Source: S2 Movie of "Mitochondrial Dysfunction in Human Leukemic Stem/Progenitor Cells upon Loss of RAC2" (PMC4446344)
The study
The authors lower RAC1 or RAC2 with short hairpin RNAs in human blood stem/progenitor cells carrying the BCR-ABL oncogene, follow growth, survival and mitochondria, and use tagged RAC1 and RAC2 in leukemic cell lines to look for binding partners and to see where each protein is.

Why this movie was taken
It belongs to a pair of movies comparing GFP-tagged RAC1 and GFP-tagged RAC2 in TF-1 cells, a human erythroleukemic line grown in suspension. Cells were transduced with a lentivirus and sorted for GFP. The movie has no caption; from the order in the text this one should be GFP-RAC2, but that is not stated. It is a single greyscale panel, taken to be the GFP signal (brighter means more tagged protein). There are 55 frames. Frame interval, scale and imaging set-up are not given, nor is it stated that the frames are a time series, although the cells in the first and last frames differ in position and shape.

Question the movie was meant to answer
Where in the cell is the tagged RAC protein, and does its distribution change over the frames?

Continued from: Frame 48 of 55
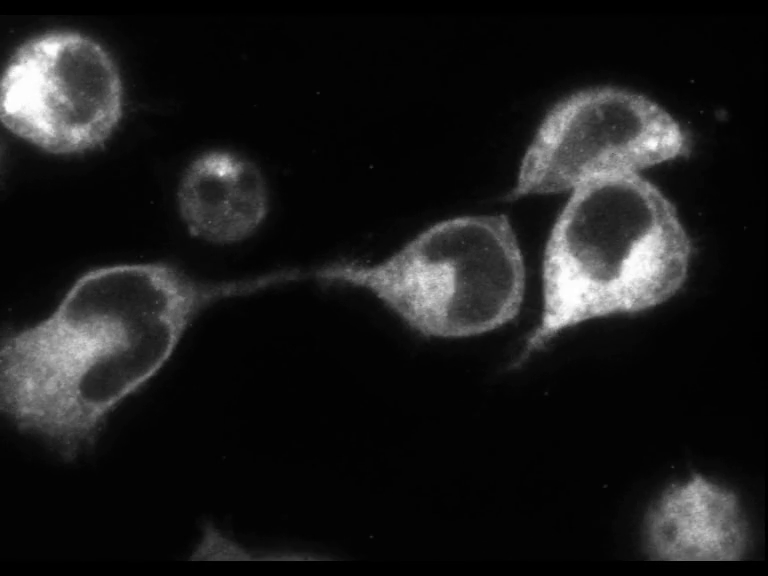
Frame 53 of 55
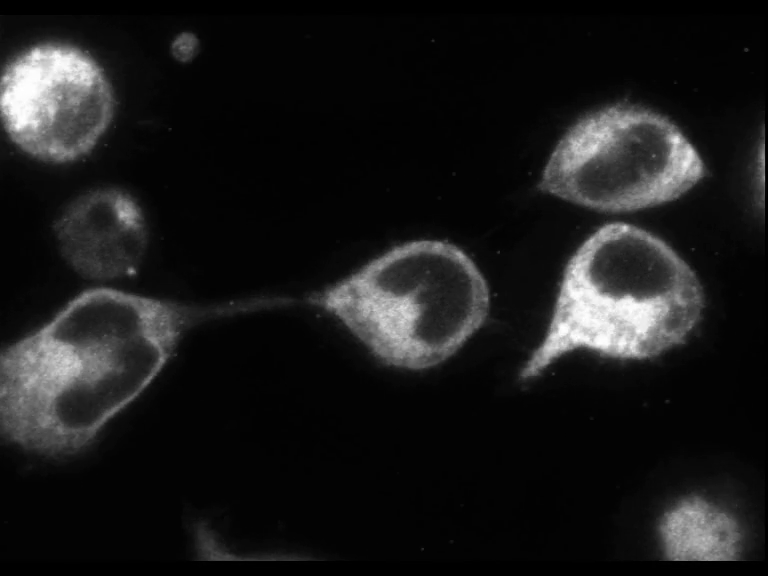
The teardrop cell parts from its right-hand neighbour, which springs into a new shape. Their broad interface narrows through frames 50–52 and opens into a visible gap at frame 53, though strands too fine to resolve could remain. As it narrows, the neighbour changes from a bent dome to a near-symmetric spindle, so the contact had probably been deforming it. A bright spot at the junction in frame 50 does not last and could be overlapping cytoplasm; the separated edges hold no RAC-rich rim. The teardrop cell's tail shortens and thickens by frame 53 as RAC-rich cytoplasm fills its base and flattens the nucleus, consistent with rear contraction around crowded organelles.

The small round cell shifts toward the spread cell faster than the spread cell retreats, and their tether shortens by about a fifth by frames 51–52. Its ragged process shrinks to a point, as if being reeled in, though active crawling would look similar. Its RAC pool still faces the tether. The loosely attached cell drifts next to the spread cell, then slows, perhaps beginning to adhere, with its internal cap retained.

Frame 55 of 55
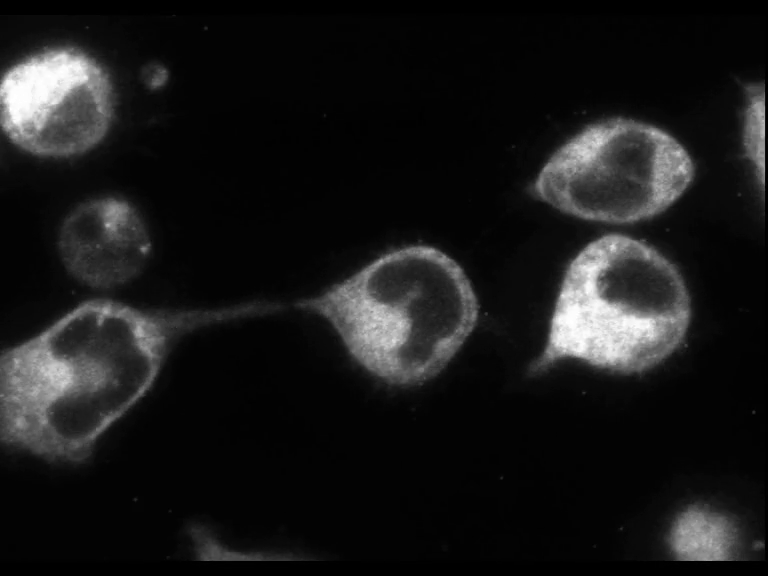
The teardrop cell pulls in its tail and rounds up, its RAC-rich cytoplasm moving with it. The tail shortens to a dim stub while the pool broadens through the rear and up one side of the nucleus, which becomes smaller in view and displaced. Rear contraction probably drives this, with rounding and focus contributing. The neighbour also blunts one tip as its nucleus becomes lobed. Its facing edge and a small point on the teardrop cell nearly touch at frame 54, and a narrow gap lies between them at frame 55.

The tether holds at nearly constant length as both linked cells shift the same way, so reeling-in does not continue. The loosely attached cell stays beside the spread cell and keeps its internal cap.

Across the movie, tagged RAC remains mainly cytoplasmic and perinuclear, moving as cells reshape without lasting plasma-membrane recruitment. That fits RAC2 better than RAC1, but it cannot identify the construct, the organelles involved or where RAC is active.

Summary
RAC GTPases cycle between GDP- and GTP-bound states and between cytosol and membranes to steer actin and adhesion. In these TF-1 cells, tagged RAC stays mainly cytoplasmic, densest beside or within nuclear indentations, probably among crowded organelles. The cells crawl, ruffle and exchange contacts, although the line grows in suspension.

Through frames 1–14, neighbours separate and the spread cell advances behind a dim sheet whose edge folds form and vanish within a few frames. The lower-left cell turns inward from about frame 15 and speeds up when its contact breaks at frame 20. By frame 21, a smaller cell emerges behind the spread cell. The two stay linked by a contact that fades almost to background near frames 32–36, then by a plain thin tether from frame 39 to 55. The teardrop cell retracts a process by frame 25, contacts another neighbour by frame 39, broadens that contact by frame 43, then largely separates and rounds up by frame 55. RAC-rich cytoplasm shifts with each reshaping. The frame interval is unknown, so speeds cannot be given.

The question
The movie answers this partly. Tagged RAC is cytoplasmic and perinuclear, often one-sided, with nuclei about a fifth to three-fifths as bright as nearby cytoplasm in the cells sampled (frames 1, 9, 21, 43, 53). Its distribution changes: the pool breaks into patches in the brightest cell (frame 12), fills nuclear indentations (frames 21, 39) and broadens as the teardrop cell rounds (frame 55). No lasting plasma-membrane rim appears, even at folds (frame 9) or parting contacts (frames 33, 48, 53); signal generally rises from the cell edge inward.

The companion movie differs sharply. There tagged RAC outlines the cells and fills spikes and long retraction fibres, with an edge about twice as bright as the interior in its clearest rounded cell. A strong rim can therefore be seen in this kind of experiment, though focal plane and cell shape may differ between the movies. If this movie is RAC2 and the companion RAC1, RAC1 favours the membrane and RAC2 the interior. In neutrophil-like HL-60 cells, RAC1 lies mostly at the periphery at rest, and RAC2 accumulates at the leading edge after stimulation [PMC5625764], so an internal RAC2 pool need not be fixed. Brief or weak recruitment could be missed here, cell thickness and focus affect brightness, and no organelle or membrane marker is shown. The construct, the compartment and RAC activity remain unproven.

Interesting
1. Nuclei bend around the RAC-rich pool and often recover (frames 21–29, 39, 55). A centrosome-Golgi cluster and its microtubules may press on a soft nucleus. The deformation is clear; the cause is uncertain. Label centrosome, Golgi and lamina, then depolymerise microtubules.

2. The tether lengthens until about frames 43–46, shortens by about a quarter by frames 51–52, then holds as both cells shift together. It could be a stretched adhesion, a nanotube, as reported between leukemic cells [PMC5352373], or a bridge left from an earlier division. Its presence is fairly sure, its continuity less so, given how faint the link is near frames 32–36 and the two overlapping processes seen there. Photoactivate a cytosolic dye in one cell to test for transfer, and stain for midbody proteins and tubulin.

3. The pool does not keep one polarity: it trails in the isolated cell (frame 9) but faces the sheet in the spread cell (frame 39). Organelle position may therefore not set direction here. Confidence is moderate, since few cells are seen. Track centrosomes and a RAC activity sensor together during crawling.

